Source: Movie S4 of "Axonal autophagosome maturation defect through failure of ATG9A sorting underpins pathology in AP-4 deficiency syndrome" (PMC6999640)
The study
AP-4 is a protein complex that sorts membrane proteins into vesicles at the trans-Golgi network; its loss in people causes a severe early-onset neurological disorder. The authors study mice lacking one subunit, AP4E1, and neurons cultured from their embryos, and compare them with wild-type littermates.

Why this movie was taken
It is part of the long-term imaging of growing axons. Cultured mouse hippocampal neurons were transfected with GFP, which fills the cell and shows its shape, and were imaged live at about 6 days in culture. This one is labelled AP4E1 KO (knockout). Single panel, a cropped strip, shown in inverted grey so that signal is dark on a pale background; GFP is the only marker described. One frame every 5 min for 6 h (72 frames); the printed clock appears to show whole hours only. No scale bar is visible in the frames supplied.

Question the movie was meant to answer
How do the shape and extent of an axon lacking AP4E1 change over several hours, and where along it do any changes occur?

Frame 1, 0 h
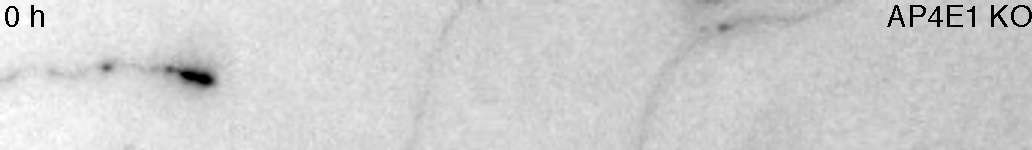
An axon without AP4E1 is caught here at its tip: a thin shaft ending in a compact, GFP-rich swelling that is probably the growth cone, with open substrate ahead of it. In growing axons generally, actin polymerisation pushes the cone's edge forward, adhesion holds it, and microtubules follow to consolidate new shaft, while motors bring membrane and proteins from a cell body that lies outside this strip. AP-4 serves that supply at its source by packaging selected cargo at the trans-Golgi network. From other work, that cargo includes ATG9A, a membrane protein needed to build autophagosomes, which in neurons often form in the distal axon. Without AP4E1 the complex cannot assemble properly, so the test is whether the far end of the axon can still extend and keep its shape over six hours.

At the start the shaft is continuous and slender, with a small varicosity a short way behind the tip. The tip is blunt, with no spread lamella or filopodia resolved, which could mean a paused cone, a compact advancing one, or an early swelling. Because GFP fills the cytoplasm, its strength there reports local volume, not any particular cargo. Fainter processes cross the path ahead, probably from other transfected cells.

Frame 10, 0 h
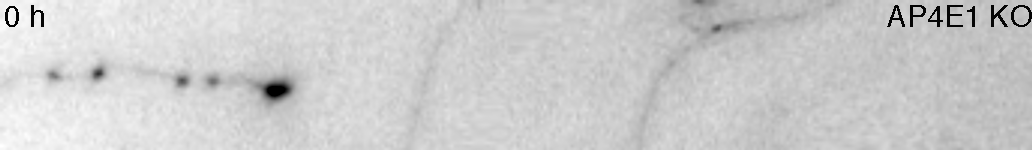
The axon without AP4E1 is still able to extend: after a pause, its tip advances about two tip-lengths, mostly near the end of this interval. The tip first drew back slightly and rounded up, then pushed forward as a compact mass. That settles the earlier doubt: this is a motile growth cone, not simply an inert terminal swelling. Probably its leading edge lost and then regained adhesion, letting actin-driven protrusion pull ahead and microtubules follow.

The cone leaves two small varicosities in its wake, which stay where it had recently been while thin shaft is drawn out between them and the cone. They are probably pockets of cytoplasm, perhaps holding organelles, not yet smoothed into an even cylinder. Another bead has become distinct further back, so the distal shaft is now more uneven. Varicosities also form in healthy axons, and GFP cannot show what fills these, so the beading cannot yet be tied to missing AP-4 cargo.

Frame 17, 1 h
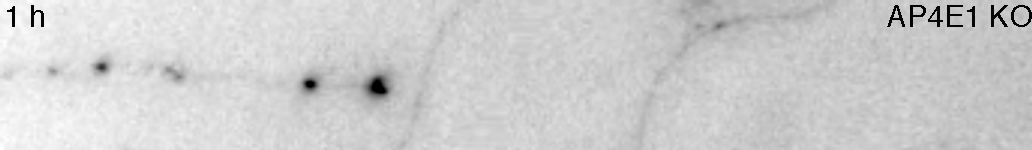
The axon without AP4E1 is now in sustained outgrowth: its growth cone advances about three to four of its own lengths, with its longest step late in the interval, and nears a faint process crossing its path. Just before that step the cone puts out a small forward bud, and within 5 min most of its GFP-filled contents lie in the bud, with only a small remnant behind. The cone then elongates and gathers back into a compact mass. So the front extends first and the bulk cytoplasm moves into it afterwards, probably through actin protrusion and actomyosin contraction.

Behind it, a first small bead appears and is lost again within a frame or so. The remnant of the transferred cone persists as a second bead, which stays put and becomes richer in GFP as the cone leaves. It therefore starts as cone volume left behind and then gains more, perhaps from cytoplasm or organelles held up there, while the shaft on either side remains very thin.

Of the two varicosities left earlier, the nearer has faded and the other has become weak and uneven, so such swellings can dissipate. One further back persists. Beading here accompanies growth, and so far does not stop it.

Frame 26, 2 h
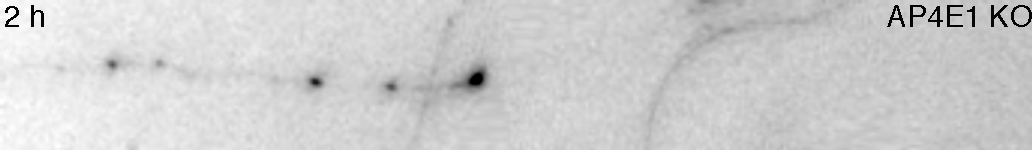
The AP4E1-lacking axon keeps growing and carries its growth cone past the process crossing its path, a net gain of roughly four to five cone lengths. The cone slows and almost stalls as it nears the process, and some GFP-filled cytoplasm briefly lags behind it. It then gathers into a larger, broader mass at the crossing and moves off faster on the far side. As it crosses, a short GFP-filled spur runs from its rear side along the neighbour, lasting about 10 min and fading once the cone has moved on. Probably the cone touched the neighbour, tested it and regained traction beyond, though a flat image cannot prove contact or say which cell owns the last of the spur. The process stays in place, and the cone itself does not turn to follow it.

A new varicosity remains near where the cone had paused, suggesting that cytoplasm or organelles are left behind when advance is halting. The strong bead behind it stays put, somewhat weaker, and the uneven swelling further back has largely dispersed. Small deposits thus form and dissolve along the shaft, while the tip still receives enough material to extend without AP4E1.

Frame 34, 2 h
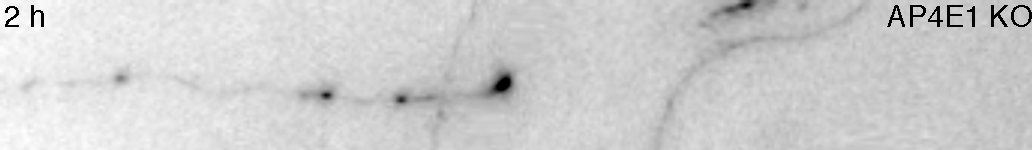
The axon lacking AP4E1 now extends slowly: its growth cone gains only about one cone length on the beads behind it, most of it early in the interval. Part of the apparent advance is the whole field shifting. The cone alternates between a rounded mass and a stretched one with a trailing tail, so its cytoplasm is still being reshaped while net progress is small. Probably protrusion and contraction continue, but adhesion ahead gives less traction.

The shaft behind is more active than the tip. The varicosity nearest the cone weakens as small GFP-rich patches appear around it, regains strength, weakens again and recovers. Cytoplasm, perhaps with organelles, is probably passing through or being exchanged with it, though this sampling cannot show in which direction. The stronger bead behind it persists, while one further back fades away. Swellings so far look like local, partly reversible accumulations along an axon that still grows without AP4E1.

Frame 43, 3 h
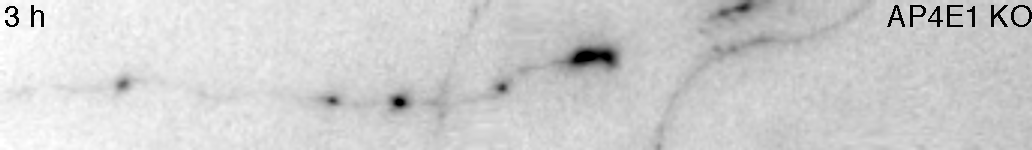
The AP4E1-lacking axon resumes fast outgrowth. After a brief hold, its growth cone veers obliquely off its former line and gains about four cone lengths, quickest in the first half of the interval and then in smaller steps. It travels mostly as a compact mass, but finally stretches to about twice its length with a slight constriction between two lobes. The larger lobe is still the rear one, so the front has probably gripped and advanced before most of the cytoplasm has moved into it.

A varicosity forms where the cone had paused, as happened at the crossing. It becomes distinct only after the cone has moved on, then gains GFP for about 15 min before weakening again, so it is more than a fixed remnant: cytoplasm or organelles probably collect at the bend and partly leave. A small patch nearer the crossing vanishes as this bead strengthens and may have moved into it, though the sampling cannot prove that.

The bead behind the crossing swells into the shaft's strongest, while its rearward neighbour weakens. Volume is thus redistributed among lasting sites without halting growth.

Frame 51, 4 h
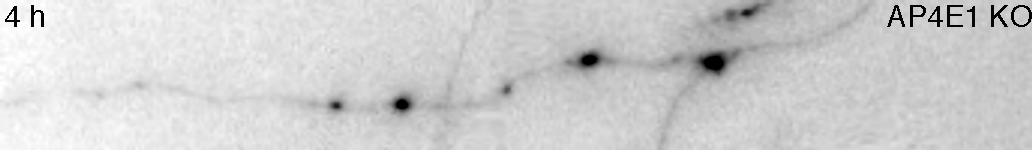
The growth cone of this AP4E1-lacking axon divides its contents: the front lobe keeps advancing, while the rear lobe stays where it was and becomes the largest varicosity on the shaft. Part of the cytoplasm first moves forward, so the front becomes the larger lobe, but the rest does not follow. Within a few frames the two lobes are joined only by thin shaft, so this swelling begins as cone volume left behind rather than by slow filling. Probably the rear stayed adherent or held organelles while traction drew the front away.

The front lobe advances steadily for about four of its own lengths and reaches the curved process ahead, ending broader there. It briefly splits again on the way, but this time its rear part rejoins it and no large bead remains, so a lagging rear does not always become a varicosity.

Far behind, the long-lived varicosity disperses into nearly even shaft. The strong bead behind the first crossing shrinks slightly, then abruptly enlarges late in the interval, its GFP rising by nearly half within 5 min, so a lasting swelling can also take on material in a burst far from the cone. Without AP4E1, then, sizeable swellings form close behind the moving tip, and older ones can grow or resolve.

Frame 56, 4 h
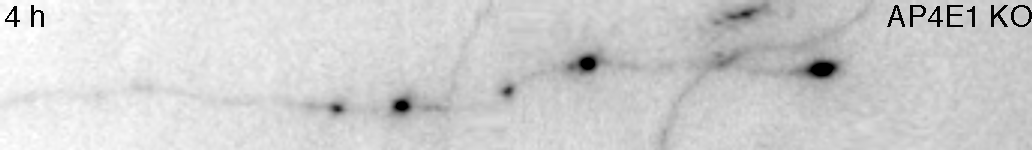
The AP4E1-lacking axon grows past the curved process and into open substrate, its growth cone gaining about four of its own lengths. The cone first deforms at the crossing, then pulls free, and makes its longest step just beyond it. It does not turn to follow the neighbour, so any contact there neither captures nor stops it.

During that fast step the cone draws out a GFP-filled tail, which then thins as the mass rounds up and moves on. This time most of the rear cytoplasm seems to keep up, probably because the rear released its adhesion or contracted forward. Only a faint patch remains at the crossing, where it overlaps the neighbour and cannot be assigned to either cell.

The large varicosity shed earlier holds its place and size, and the beads behind it also stay put. Sizeable swellings can therefore persist while the tip advances, so any obstruction they cause is not enough to halt growth on this timescale.

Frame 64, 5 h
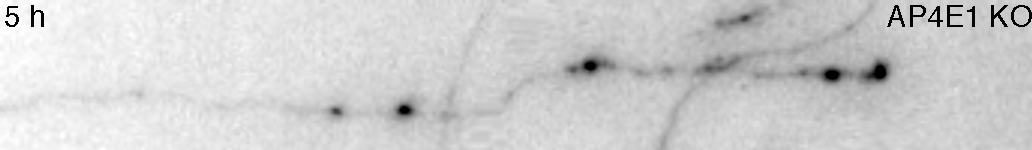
The AP4E1-lacking axon moves its growth cone's contents into a new front, leaves a remnant behind as a varicosity, and then stalls. The cone first rounds up and puts out a small bud while most of its cytoplasm is still behind. Within about 10 min most of it has passed into the bud, and only a small mass remains at the spot the cone had occupied. The front gains about two cone lengths in the first half of the interval, then flattens across its path and holds there with a short trailing skirt. Probably it has lost traction or met something GFP does not show.

During the stall the remnant refills. The front shrinks slightly at first, then recovers, and GFP in the bead and front together rises. A patch in the shaft just behind also reaches the bead as it grows. Cytoplasm is therefore probably arriving along the shaft, with at most a small return from the tip. The large varicosity shed earlier kept its volume from the start, whereas this one is nearly emptied and then fills.

Near the curved process, patches come and go; three successive positions line up as if one packet moved back toward the cell body, though 5 min sampling cannot prove it is the same one. The bead at the bend disperses into shaft, while the large varicosities persist. Without AP4E1, swellings still appear close behind the tip, and smaller ones can resolve.

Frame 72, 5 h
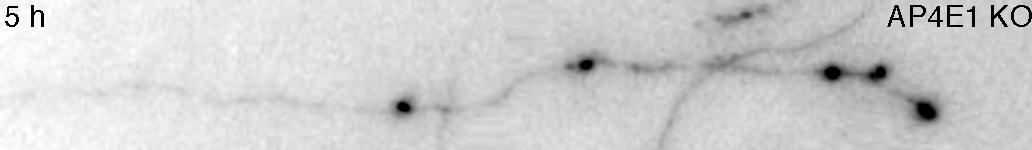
The axon without AP4E1 ends its stall by changing direction. Its cone first enlarges while the shed bead behind it shrinks a little and GFP appears between them. The bead loses far too little to account for this, and it soon refills, so most of the added cytoplasm probably comes along the shaft from further back and passes through. The cone then stretches obliquely to one side and separates into two lobes, but this advance fails: within 5 min of that separation the outer lobe is gone, leaving a faint stub, and a new protrusion is already leaving the same mass toward the other side. Probably the first front lost adhesion and its contents were pulled back, while the second gripped.

The cone finishes about two to three lengths from the stall site on very thin shaft, leaving another varicosity there. The tip region now holds clearly more GFP than when the interval began, spread over two beads and the cone. Far behind, a small bead disperses, and another, weaker one comes up at the first crossing, where it cannot be cleanly separated from the neighbour; the strong bead and the large varicosity persist.

Over six hours this axon extends repeatedly, with swellings forming mainly where its cone pauses or divides. One axon without a wild-type partner in the same movie cannot show that they are due to AP-4 loss.

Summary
This axon grows by advancing its tip, while GFP-filled cytoplasm is redistributed unevenly along a thin shaft. Probably actin protrusion and adhesion pull the growth cone forward, microtubules consolidate the shaft, and transport from the cell body supplies it; GFP shows only shape and local volume. At clock 0 h the cone pauses, draws back slightly and then advances. During 1–2 h it grows quickly, slows at the first neighbouring process, passes it and slows again. Late in the 2 h period it veers and speeds up. Between about 3.5 and 3.75 h it splits: its front moves on, reaching the curved process at about 4 h and passing it, while its rear stays as the largest varicosity on the shaft. At about 4.75 h most of the cone passes into a new front, leaving a bead, and then it stalls. After 5 h its tip region gains volume, loses one oblique advance and grows out on the other side. Older small swellings disperse, but two large ones, behind the first crossing and at the 3.5 h split, last to the end. Losing AP4E1 therefore does not prevent this axon from extending over six hours.

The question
The axon lengthens greatly, in bursts, and its shape changes mainly near the tip. Swellings form where the cone pauses, bends or divides; further back, existing ones grow, shrink or disperse. The 0 h and 1 h frames show extension and a bead left behind the cone. The 3 h and 4 h frames show the two-lobed cone, the varicosity its rear became and a second bead left at the tip. The 5 h frames show further swelling there, with the bend bead and an older proximal bead gone. The companion wild-type axon (Movie S3) covers a similar distance in the same time if the two strips share a scale, although it stalls and pulls back between about 3 and 4 h. Its shaft stays nearly smooth: beads form near its tip during that stall, but vanish once it grows again. The contrast is therefore in swellings that last, not in the ability to extend. It agrees with the numerous axonal swellings reported in cultured AP4E1-knockout hippocampal neurons (PMC5940238). With one axon of each kind and no scale bar or cargo marker, these movies alone cannot establish the cause.

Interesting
1. The cone leaves part of its own volume behind as a lasting varicosity (about 1.2 h and 3.5 h). A bud or lobe extends first, most of the contents move into it, and the remainder stays. In a short wild-type clip (Movie S5) a bead left by the cone is gone within about 10 min. The rear may stay adherent or hold trapped organelles. The event is clear, the cause uncertain. Imaging adhesion, microtubule, ER and ATG9A or LC3 markers in knockout, wild-type and rescued neurons would test this.

2. The bead behind the stalled cone is a remnant that refills, dips slightly as the cone enlarges, then recovers (4.75–5.5 h). GFP in bead and cone together rises far more than the bead ever loses, so material probably arrives along the shaft and passes through. I am moderately confident of the net inflow, less of the route, because the brightest parts are clipped. Photoactivating GFP further back and in the bead, with faster and volumetric imaging, would show where it goes.

3. The cone crosses two neighbouring processes without following either, slowing at the first and deforming at the second. At the first, a short spur runs along the neighbour for about 10 min and is then lost, which suggests touching and testing, but the cone could also pass at another depth. The path is clear, contact is not. Confocal stacks with a membrane label, and crossing counts in both genotypes, would help.

